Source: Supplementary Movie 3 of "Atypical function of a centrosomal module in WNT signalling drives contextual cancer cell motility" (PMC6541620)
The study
The authors treat cultured human MDA-MB-231 breast cancer cells with active-conditioned medium (ACM), a serum-free medium collected from L cell fibroblasts that contains exosomes. They use siRNA and inhibitors to test which centrosomal and WNT pathway proteins matter for cell shape and movement.

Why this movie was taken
It extends work on flat dishes to 3D culture. Cells were transfected with siRNA, embedded 48 h later as single cells in 75% Matrigel, and kept in assay medium for a further 24 h before live imaging. Three panels, labelled in the frames: left, control RNAi in DMEM (unstimulated); middle, control RNAi in ACM; right, CEP192 RNAi in ACM. The grey image is transmitted light; what the green signal reports is not stated in the text available. The methods give one image every 15 min during 16 h, but the file has 33 frames, so its actual frame interval is unsure. No clock or scale bar is visible in the frames shown.

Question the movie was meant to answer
How do cell shape and behaviour over time in 3D Matrigel compare between the three conditions?

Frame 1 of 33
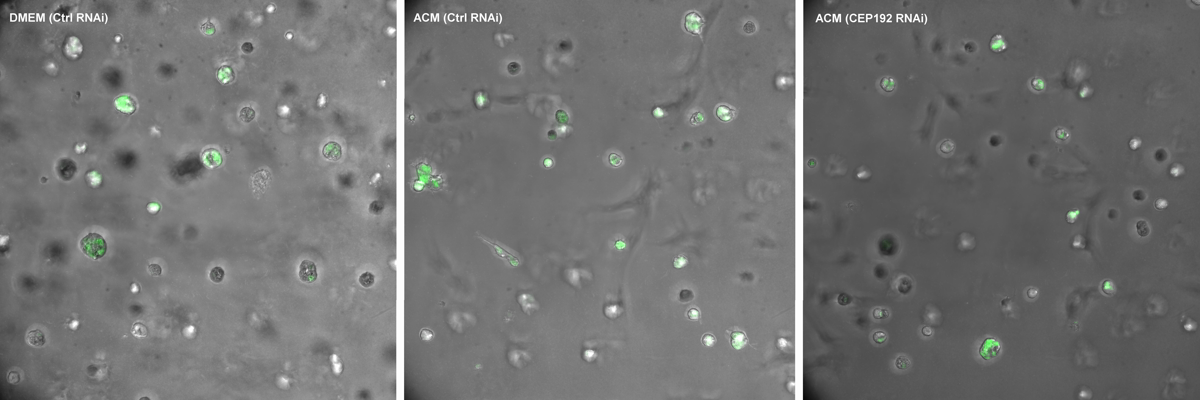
These are single MDA-MB-231 breast cancer cells suspended in Matrigel, a laminin- and collagen IV-rich gel. To move through it, such cells usually polarise, push out actin-driven protrusions, grip the matrix and pull the body forward, squeezing through or degrading the gel. In other work, fibroblast exosomes promote protrusion and motility in breast cancer cells through autocrine WNT-planar cell polarity signalling (PMC11720052). CEP192 is a centrosomal scaffold that recruits microtubule-nucleating and mitotic kinase machinery, so its knockdown tests whether the response needs centrosomal proteins.

The cells have already had 24 h in assay medium, so any response may have begun. Unstimulated control cells are nearly all round, in focus and out of it, which suggests they are unpolarised. In ACM, control cells already protrude: one is spindle-shaped, a three-lobed labelled cluster at the field's edge bears short spikes, two round cells each hold a fine tail or thread, and long processes lie out of focus. Many neighbours remain round. CEP192-depleted cells in focus are mostly round, but several elongated cells lie at other depths there too, so depletion has not removed the elongated form. Small, bright round bodies in all panels could be dying or out-of-focus cells. The label is patchy and its identity unstated, so I won't assign it a function. Motility cannot be judged from one frame.

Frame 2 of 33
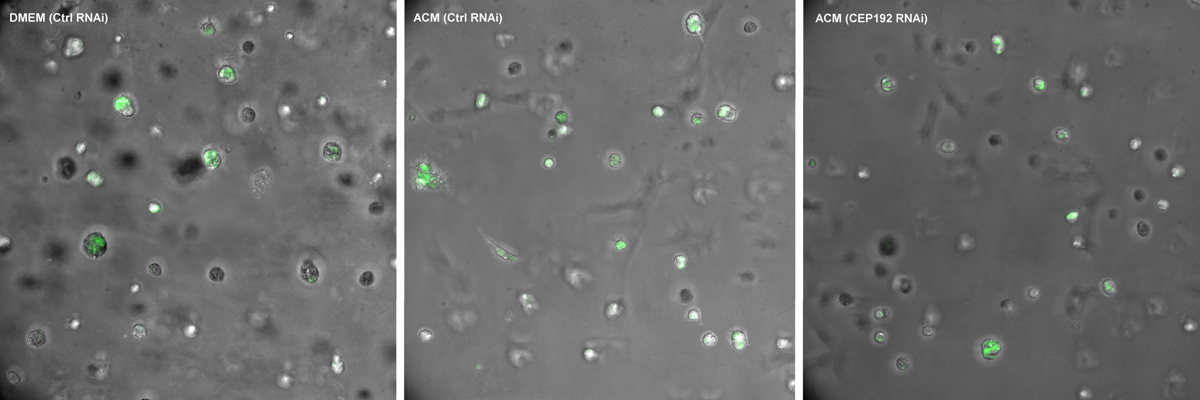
Unstimulated control cells are active but going nowhere. Each stays in its place in the gel while its contents rearrange: the green-labelled material shifts inside several round cells, and an oval cell's lobe at one end becomes more distinct. That lobe could be a bleb, where cortical contraction pushes membrane outward, but one step cannot separate this from the cell turning. One round cell holds a hair-thin process in both frames, so these cells are not entirely smooth. It is probably a filopodium or retraction fibre, and the cell body does not follow it.

In ACM, the spindle-shaped control cell keeps its long axis but looks narrower, with a fine tapering process, consistent with sustained polarity and changing traction on the matrix. Its body has barely moved. CEP192-depleted cells mostly remain round and in place, with small outline changes in a few. The difference so far is therefore in shape; a difference in migration is not yet shown.

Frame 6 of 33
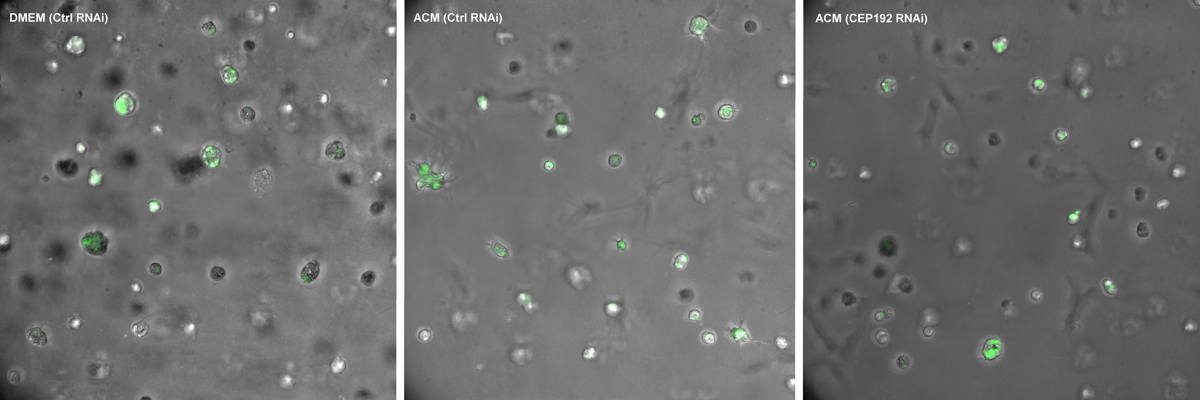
Exosome-containing ACM seems to keep control cells switching between compact and protrusive states, while one cell deeper in the gel moves its body. The spindle-shaped cell pulls in its long process and becomes a short oval almost in place, so my earlier reading of sustained polarity was too strong. The round cell with a fine thread lengthens it until it reaches about a body length, and the tailed cell branches into several spikes. These are probably actin-driven protrusions gripping the matrix. Deeper down, a long, blurred cell shifts its dense body along its own axis by roughly three to four round-cell diameters, leaving a thin process behind, and a fan of fine tips opens at the front. This looks like a leading process that holds while contraction draws the nucleus and cytoplasm up to it; the steady path makes a focus change alone unlikely.

Unstimulated cells still deform: the enlarged cell goes from round to angular, then oval and lumpy, without extending a process or travelling. Shifting cortical contraction could explain this, as could rotation. Most in-focus CEP192-depleted cells stay round; one gains a small bud and another becomes two-lobed, but none turns spiky. Elongated cells persist there at other depths, so protrusion is not blocked everywhere.

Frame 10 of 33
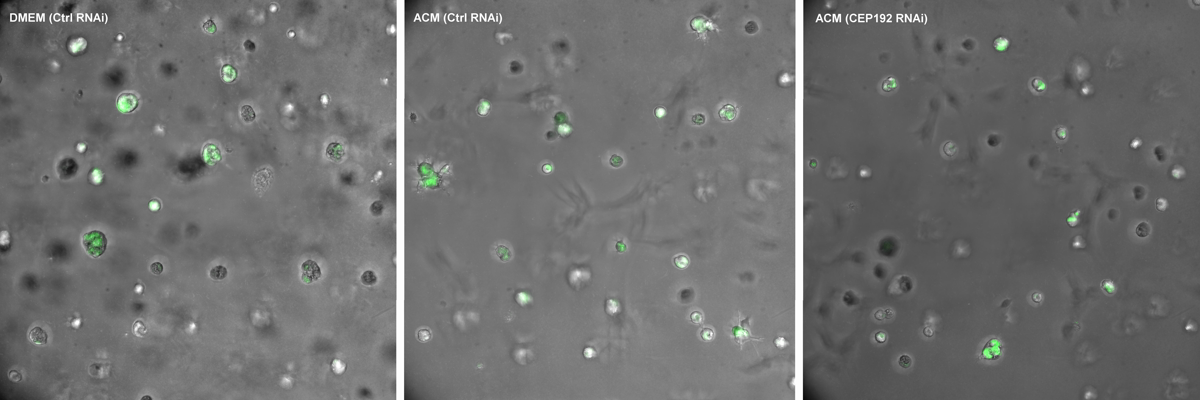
Control cells in ACM are probing the gel with branched protrusions, the clearest contrast with the unstimulated cells so far. In the deep cell whose body has just moved, the front splays into a fan that settles into a fork by the end, and the body halts where the branches meet. Forked tips like these probably test several matrix contacts at once, and the branch that grips best would set direction. The cluster at the edge keeps its radiating spikes and pushes out a small pale lobe, and the two spiky cells carry several branches each, yet none of these travels far. The former spindle cell is now a short oval. Two smooth round cells have drawn closer together, by their own pull or through the shared gel.

The enlarged unstimulated cell reshapes its outline and contents in place, without protruding. CEP192-depleted cells show some of the same behaviour as the ACM controls: the largest cell draws part of its edge into a short point, and a deep elongated cell slides its dense body toward a three-way branch that forms at its end. Most others in focus stay round. The largest cell's labelled material separates into lobes, but without knowing the marker I can't call this division.

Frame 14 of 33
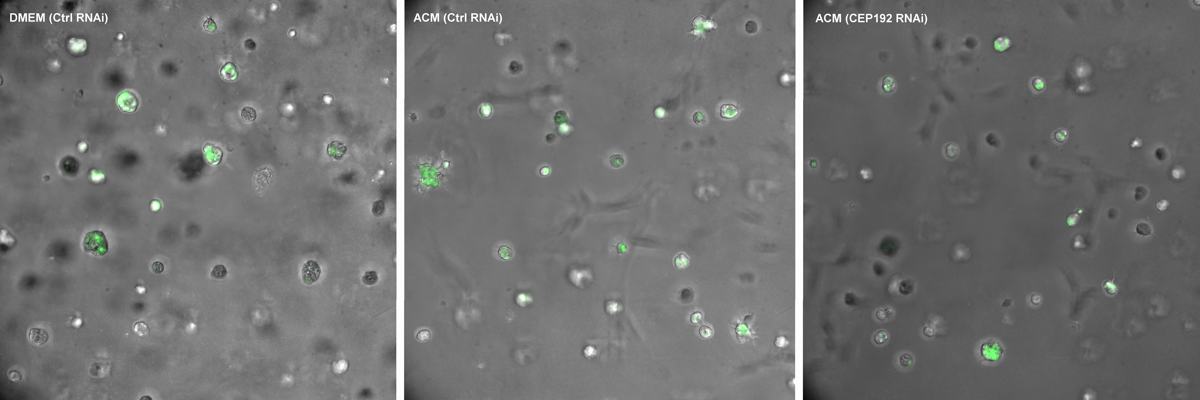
Control cells in ACM sustain their protrusive state without much net travel. The two spiky cells and the edge cluster keep their projections throughout, so these are not brief bursts. The deep forked cell still holds its two main branches while its body draws together behind the fork, which probably reflects branches gaining and losing grip before one wins. Two smooth round cells that had been approaching now touch, so even rounded cells can shift by most of a cell diameter.

The unstimulated enlarged cell cycles between angular and rounded outlines in place, as its labelled patches disperse and regather. Contractile activity without stable protrusions would explain this, though rotation could add to it.

The largest CEP192-depleted cell extends a fine thread and then nearly loses it, as its separate lobes merge into one broad mass, which weakens division as an explanation. Two other in-focus depleted cells each put out a thin spike, and a deep cell keeps a three-armed shape with its body at the junction. Depletion has therefore not abolished protrusion. Incomplete knockdown is one reason; another is that CEP192 loss itself can elongate cells, as it does in other cell lines in flat culture, where microtubules grow from the Golgi instead yet migration slows (PMC4074188).

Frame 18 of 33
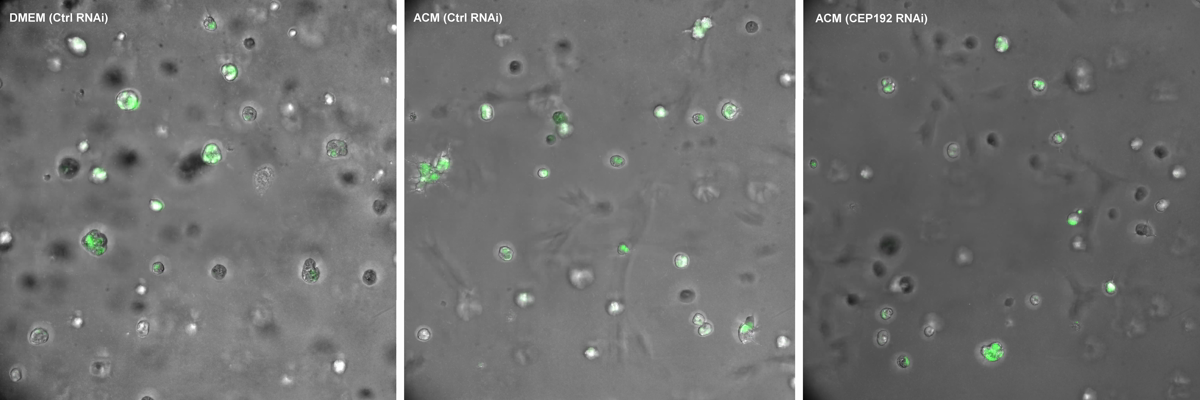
Control cells in ACM are changing how they deform. The two spiky cells lose many of their fine projections and become lobed, though each keeps at least one. In the edge cluster, a rounded, labelled part swells outward from the body while fine threads remain around the rest. Actin-driven probing giving way to contractile, bleb-like activity could explain this, as could one cell of the cluster squeezing out of it. The deep forked cell keeps both branches, but its dense body contracts into a compact, nearly round mass just behind them; the cell probably shortens while its front contacts hold. A separate long, curved process becomes clear below it, although changing focus prevents me from tracing it to one cell.

The enlarged unstimulated cell alternates between notched, angular and round in place. One small unstimulated cell draws into a point with a short, thin process, so weak protrusion occurs without ACM, but its body does not follow. The largest CEP192-depleted cell is lobed and nearly smooth, while a neighbour holds a thin spike before it fades, and another flattens along one side into a pointed, spreading edge. The contrast with ACM controls is one of degree.

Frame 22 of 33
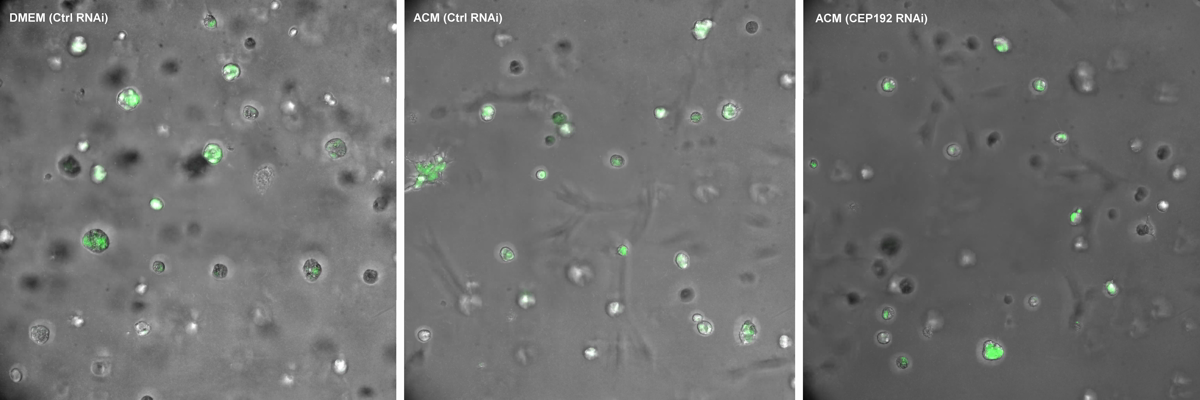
Control cells in ACM now differ sharply from one another. The edge cluster stretches along one diagonal: its swollen part draws back among fine spikes while the opposite side sends a thick, labelled process toward the edge of the field. Continued outgrowth makes fragmentation by death less likely. Deeper in the gel, the forked cell keeps both branches, but its compact body spreads out again into a thin bridge that joins them to a process behind; material probably flows back along the cell axis while the tips stay anchored. The two formerly spiky cells become compact, so neighbours are not in step.

The enlarged unstimulated cell forms a deep cleft, then quickly closes it and rounds up in place. Local cortical contraction followed by relaxation could explain this, as could an abandoned division or a turning, folded cell; no separation follows. A small unstimulated neighbour keeps its thin, pointed process. The largest CEP192-depleted cell raises one fine spike and loses it within a few frames. Another depleted cell develops a flared, pointed part beside its round body, the clearest in-focus protrusion in that group, and deep branched cells persist around them. Depleted cells can therefore protrude, but fewer of the in-focus ones do so than bristle in ACM controls.

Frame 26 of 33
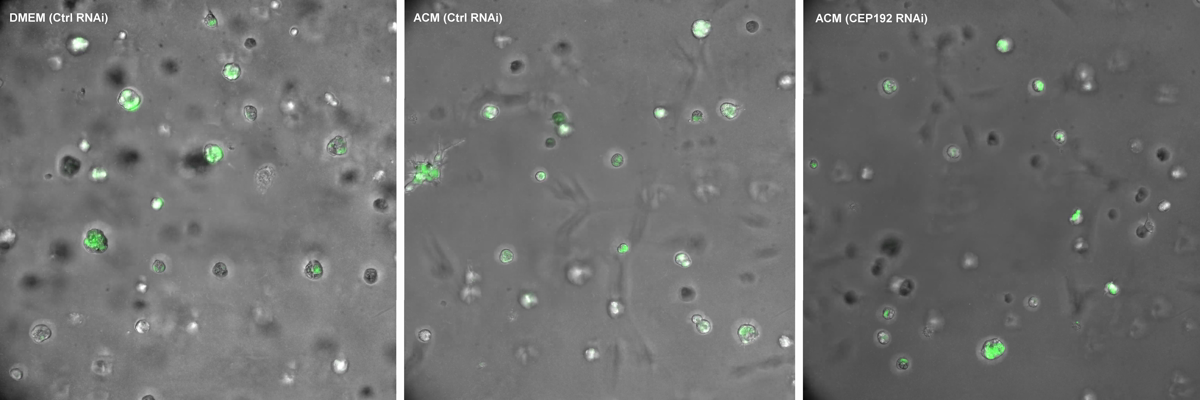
Control cells in ACM keep building protrusions, most clearly in the edge cluster. It now has processes at two opposite ends: the one toward the edge of the field persists, and a new thin one reaches into the gel on the facing side, while its labelled body stays put. Growth along one axis could be an early step toward polarity, with actin-driven tips gripping the matrix before traction moves the body, but opposed pulls would also hold it in place. The deep branched cell keeps both arms of its fork, linked by a thin bridge to a process behind, so this shape is durable. The tailed cell, once spiky, rounds up completely and the other spiky cell stays compact, so cells remain out of step.

The enlarged unstimulated cell notches again, then becomes rounded and lumpy in place. Repeated indentation without separation argues against an abandoned division; contraction or rotation remains possible, and it may be a small cluster. The largest CEP192-depleted body redistributes its labelled contents without spikes. The depleted cell with the flared part pulls its points in, and that part rounds up beside the original body. This could be a division or a pre-existing pair rounding apart; no nuclear marker shows which. Deep branched cells persist nearby.

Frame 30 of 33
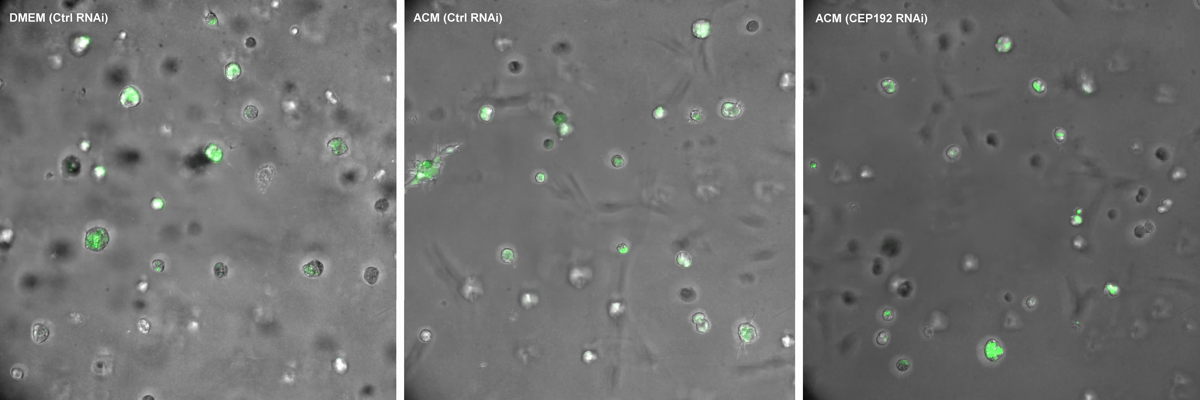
Control cells in ACM still elongate and probe, and the edge cluster now looks more polarised. A forked extension on the side facing the field resolves into one thicker, tapered arm, while its labelled body stays near the edge; the reach gains little, so this is reorganisation more than advance. Deeper down, the branched cell reverses. One arm of its fork withdraws, and a dense body gathers at the old fork and moves back along the bridge by more than a cell diameter. Release of the front contacts followed by traction from the other end would explain this, so the cell has probably switched its leading side. A compact cell that had lost its spikes puts out fine processes again.

The enlarged unstimulated body indents briefly, then becomes rounder in place as its labelled patches spread and regather. The largest CEP192-depleted body stays smooth while its contents draw into one mass. Another depleted cell narrows into two bright round parts, and the earlier flared cell is now two rounded bodies. Division is possible in both, as is a pair turning into view. Deep depleted cells keep branched shapes, and one body starts moving into a side arm, so the difference from ACM controls is still one of degree.

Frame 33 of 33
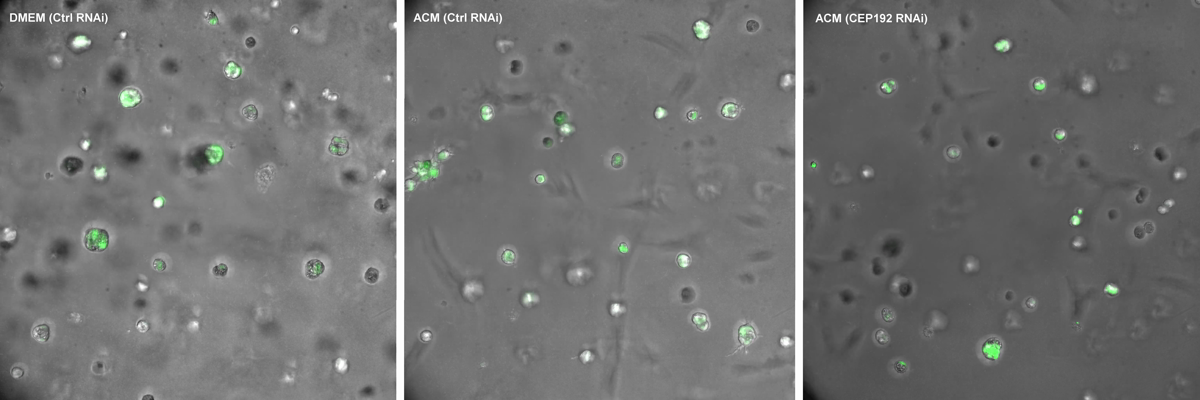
Control cells in ACM end the movie still switching between protruding and retracting. The edge cluster's tapered arm shortens over these frames and ends as a rounded knob, so its polarity did not last. Failed grip followed by contraction could explain this, as could a cluster loosening; death cannot be ruled out before the movie stops. The deep cell carries on its reversal: its dense body travels back to the opposite end, close to where it began, having shuttled three to four round-cell diameters each way. Motility therefore occurs, but without lasting displacement. A formerly spiky cell lengthens its new fine processes.

The enlarged unstimulated body goes from oval to round to boxy in place. The largest CEP192-depleted body stays round as its labelled lobes rearrange, while a deep depleted cell slides its dense body out along a side arm, two to three cell diameters from where it began. Among cells in focus, ACM controls bristle and branch most, while CEP192-depleted cells do so less but not never. Among deeper cells, elongation and body movement occur in both ACM groups and no such cell is clear in the unstimulated one. This fits some centrosomal support for the exosome response, but the single fields show reduction rather than loss.

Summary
MDA-MB-231 cells in Matrigel move when actin-driven protrusions grip the matrix, contraction pulls the body forward, and microtubules help hold one axis. Times are frame numbers, because the interval is unsure (about 8 h in total at 15 min, 16 h at 30 min).

Unstimulated control cells stayed mostly round from frame 1 to 33. The enlarged one repeatedly indented and rounded in place, probably through cortical contraction or rotation; one small cell drew out a short, pointed process (clearest at 18 to 24).

ACM-treated controls were more protrusive but inconsistent. A spindle cell shortened by frame 6 and was round by 18. Two round cells with fine processes became spiky by 6, were compact by 22, and one regrew processes from 28. The edge cluster bristled from frame 1, grew processes at opposite ends (20 to 30) and pulled in the arm facing the field by 33. Deeper, a branched cell moved its dense body three to four round-cell diameters (frames 2 to 8) and back (28 to 33).

CEP192-depleted cells in focus mostly stayed round, with a few short-lived spikes and one flared cell (12 to 24). Deep elongated, branched cells persisted, and one moved its body two to three cell diameters overall. Small shifts shared by neighbours are gel or stage drift.

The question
The movie answers this partly. ACM clearly changes behaviour: elongated, branching, moving cells are present at depth from frame 1 in both ACM groups, and none is clear in the unstimulated group. The CEP192 effect is weaker. In focus, depleted cells bristle and branch less than ACM controls (frames 6 to 14), but at depth both ACM groups hold several elongated cells. This fits a partial CEP192 contribution to the ACM response, and does not show a block.

Three limits remain: each condition has one field with few sharply focused cells, the shape differences already exist at frame 1, and the unstimulated field has an uneven background that could hide faint processes. Deep bodies can be seen moving, but migration cannot be compared by counting so few. Knockdown level, viability and the role of exosomes themselves cannot be judged here.

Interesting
1. Protrusions in ACM are reversible, and neighbours are out of step (frames 6, 18, 28, 33). One deep cell even reverses, its body shuttling between anchored ends. Cells may switch between actin-rich and contractile states, or lose grip on one side. I am fairly sure of the reversals but unsure of the cause. LifeAct and nuclear imaging with ROCK or Arp2/3 inhibition would test this.

2. Elongated cells in both ACM groups lie mostly at other depths, while most in-focus cells are round. Stiffness, cell contacts or proximity to the glass could favour elongation, so some may not be fully embedded. After CEP192 loss, incomplete knockdown is one explanation; another is that depletion itself elongates cells, as in other lines in flat culture, where migration also slowed (PMC4074188). Confidence is low to moderate. Z-stacks with cell shape scored against depth, and CEP192 staining of the same cells, would separate these.

3. Two round CEP192-depleted bodies become pairs (by frame 30), whereas two round ACM controls come together and press into one body (touching by 14, compact by 33). Large bodies in the unstimulated and depleted groups indent without separating. Division, pairs turning into view and small clusters are all possible. Confidence is low. Membrane and nuclear labels in 3D would distinguish these.

